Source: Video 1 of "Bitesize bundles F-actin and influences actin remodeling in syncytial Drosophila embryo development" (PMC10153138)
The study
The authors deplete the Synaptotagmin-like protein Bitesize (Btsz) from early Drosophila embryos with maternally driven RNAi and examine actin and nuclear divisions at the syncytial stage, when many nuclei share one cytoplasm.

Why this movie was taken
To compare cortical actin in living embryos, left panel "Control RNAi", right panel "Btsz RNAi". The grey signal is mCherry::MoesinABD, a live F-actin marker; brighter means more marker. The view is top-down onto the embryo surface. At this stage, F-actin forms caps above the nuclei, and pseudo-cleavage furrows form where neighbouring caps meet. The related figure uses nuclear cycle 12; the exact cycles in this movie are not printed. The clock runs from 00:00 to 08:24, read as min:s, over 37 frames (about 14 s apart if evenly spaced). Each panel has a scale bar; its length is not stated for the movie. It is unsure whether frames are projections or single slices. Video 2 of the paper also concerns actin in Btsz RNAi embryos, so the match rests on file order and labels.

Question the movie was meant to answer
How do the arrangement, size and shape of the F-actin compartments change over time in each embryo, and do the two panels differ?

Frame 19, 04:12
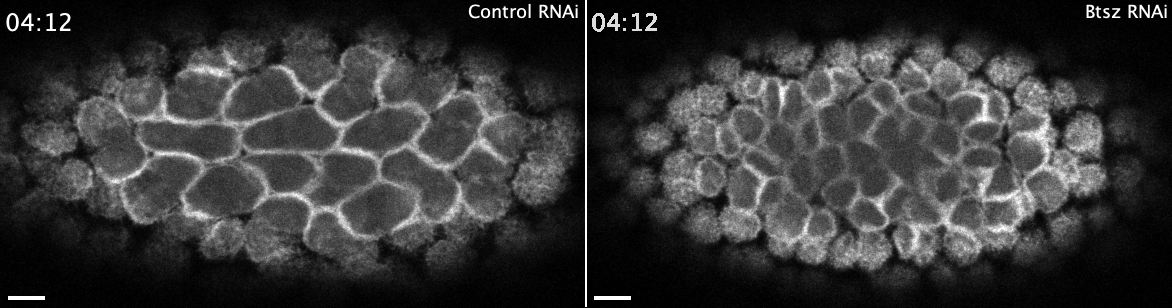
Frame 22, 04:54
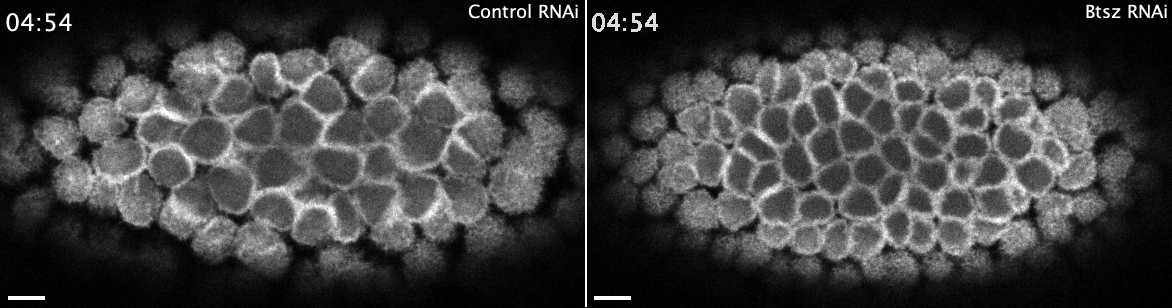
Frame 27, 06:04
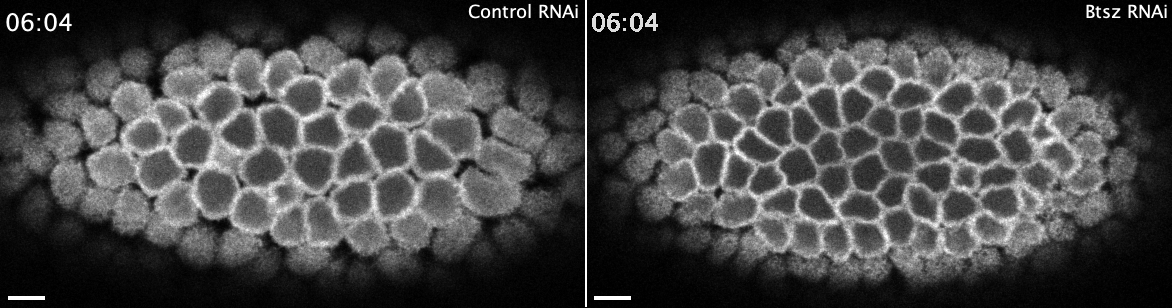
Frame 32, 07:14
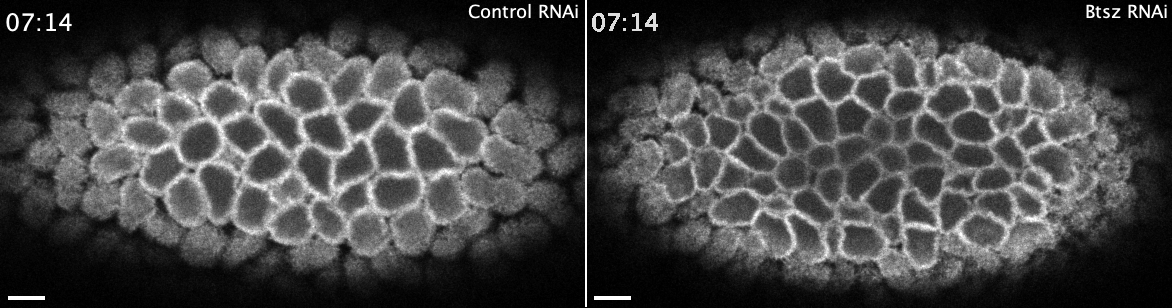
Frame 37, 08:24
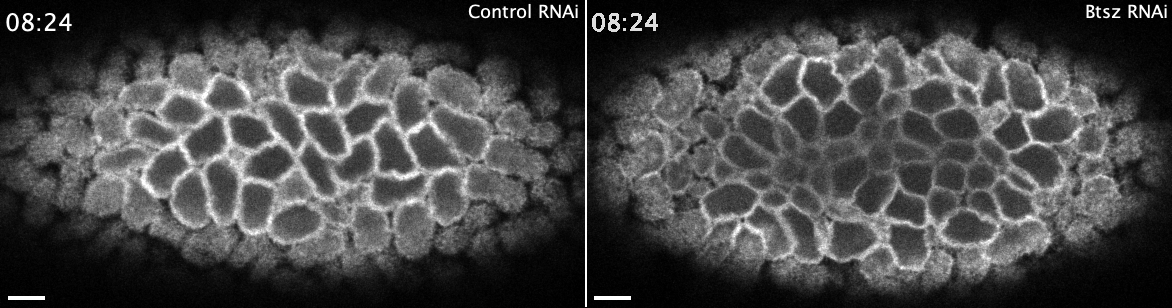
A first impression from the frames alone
An inward actin notch precedes the collapse of one compartment, while a crescent-shaped neighbour recovers. Seen: one compartment is open at 05:36, becomes kidney-shaped as an actin projection enters from one side around 05:50-06:32, then shrinks, fills with granular actin and has lost its clear interior by 08:24. A nearby crescent-shaped compartment, also indented at about 05:50, instead fills out and becomes one of the largest open ones. Inference: the notch could be an ingrowing furrow or fold, a partial false seam, or actin gathering over a nucleus that is leaving. The opposite fates suggest that indentation alone does not doom a territory.

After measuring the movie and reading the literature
An actin tongue splits one compartment before loss
In one fly embryo depleted of Bitesize, one actin-walled compartment is dented by a tongue of actin, cut in two and gone from view within about two and a half minutes, but most compartments that shrink there do so without such a tongue.

In early fly embryos each nucleus sits under an actin cap, and furrows wall it off from its neighbours. After Bitesize depletion some compartments become small or vanish. The first reader picked one near the right end of the Btsz RNAi embryo and said an actin notch came before its loss, while an indented neighbour recovered.

What cannot be tested comes first: there is no nuclear channel and no z-stack, so why the compartment is lost, and whether its nucleus leaves, is unknown.

The observation itself holds, for one compartment. It is open and convex at 05:36. A bright tongue enters at 05:50; the convexity deficit more than doubles by 06:04 while area is down only 4% at 06:18. By 07:42 two pockets of 88 and 90 pixels remain; by 08:10 none, and signal there has nearly doubled with panel mean almost unchanged. The crescent-shaped neighbour meanwhile grows from 328 to 1119 pixels. A general focus change is unlikely, since nearby compartments clear while this one fills.

I first thought surviving neighbours pushed the wall in. The test went against this. The wall at the notch thickens from 9-10 to 15-16 pixels while the rest stays at 9-10, and no neighbouring lumen enters it. Across 66 territories, shrinkage is unrelated to growth of the neighbours (rho -0.05, p 0.68). The notch is an ingrowth or fold of actin.

It is not the usual route. In a gallery of 13 shrinking territories only this one clearly shows a bisecting tongue, with one ambiguous. The compartment just below shrinks from 689 to 284 pixels without indenting. Among 65 tracked compartments, early concavity does not correlate with later area (rho 0.11, p 0.40); halving is commoner among notched ones (9 of 19 against 11 of 46), but the significance depends on the cut-off, and an earlier, poorer tracker gave the opposite trend. The control also has a small territory that fills in.

The best-supported reading is a failing territory, of the nuclear-fallout kind, with an unusual actin ingrowth during its failure. Support is indirect: nuclei leave the surface in this paper's histone data, and gaps left by lost nuclei fill with myosin network (Fig 5C), both later in development. A false seam over an abnormal nucleus, or a bent furrow of the Fig S2D kind, remain open.

The paper shows small, granular and bimodal compartments (Fig 2A-B), retracting furrows and lost nuclei, but not this sequence in the parts examined. The nearest outside result ties fallout to poor cap growth (PMC8149123). What is left as new is the order of events in one compartment.

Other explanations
1. Late partial seam across a territory with two nuclei or a misshapen nucleus (18%). For: a wall-like tongue crosses the lumen and leaves two near-equal pockets. Against: both pockets are gone 28 s later; A looks like one daughter cap of the last division. Nuclear content untested.

2. Membrane fold or wavy furrow (12%). For: the notch is a thickened wall, and bent furrows are reported in Btsz RNAi (Fig S2D). Against: bending alone would not abolish the lumen.

3. Neighbours pushing the wall in (3%; my first reading, now rejected as the cause of the notch). For: F grows at the corner and (838,235) is narrowed between growing neighbours. Against: no neighbour lumen enters the notch, which thickens instead; across 66 territories own and neighbours' area change are unrelated (rho -0.05, p 0.68); E is not adjacent to A.

4. Focus, tilt or drift (7%). For: A lies near the curved end, the field drifts, the panel centre dims late. Against: D, E and F change from pale to clear in the same frames, opposite to A; patch shifts under 5 px per frame. A dip of the surface over A alone is not excluded. Part of D, E and F's growth may itself be a change of depth.

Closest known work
Nearest: PMC10153138 (source, opened). Same embryos; small compartments, bent furrows and fallout reported. Left as new: the order notch, split, fill-in, in one compartment.

PMC8149123 (passages opened): with Arp2/3 reduced, nuclei fall out after apparently normal divisions; fallout correlates with cap area growth, not cap intensity. Same: failed cap growth goes with loss. Differs: passages returned for 'buckl', 'indent', 'collaps', 'shrink' describe no notch.

PMC8410080 (passages opened): weakening the cap or its actomyosin border gives irregular or lop-sided caps. Same: irregular outline. Differs: no compartment loss in the passages read.

PMC13197460 (passages opened): cortical nuclei expelled singly or in pairs at 29 °C. Same: cortical nuclear loss. Differs: cause; no notch in passages read.

PMC5786337: abstract only, not opened.

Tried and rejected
- Neighbour-pushing as the cause of the notch: my first reading; wall test and neighbour-area test both went against it. My earlier statement that E and D touch A was also wrong; only F and B are at the notch.
- First tracker lost 23 of 62 Btsz tracks, partly because the dim centre fell below threshold; its notched/unnotched counts for halving (5 of 12 against 30 of 50) went the other way from a check. Replaced by propagated watershed.
- Control association of notching with shrinkage (5 of 12 against 1 of 25, p 0.009) not read as biology: several labels are dark inter-cap gaps. It still means the Btsz trend cannot be called specific.
- Spliced or repeated frames: frame differences 10-26, none near zero (a check version suffered integer wrap).
- Saturation under 0.1% in sampled frames.

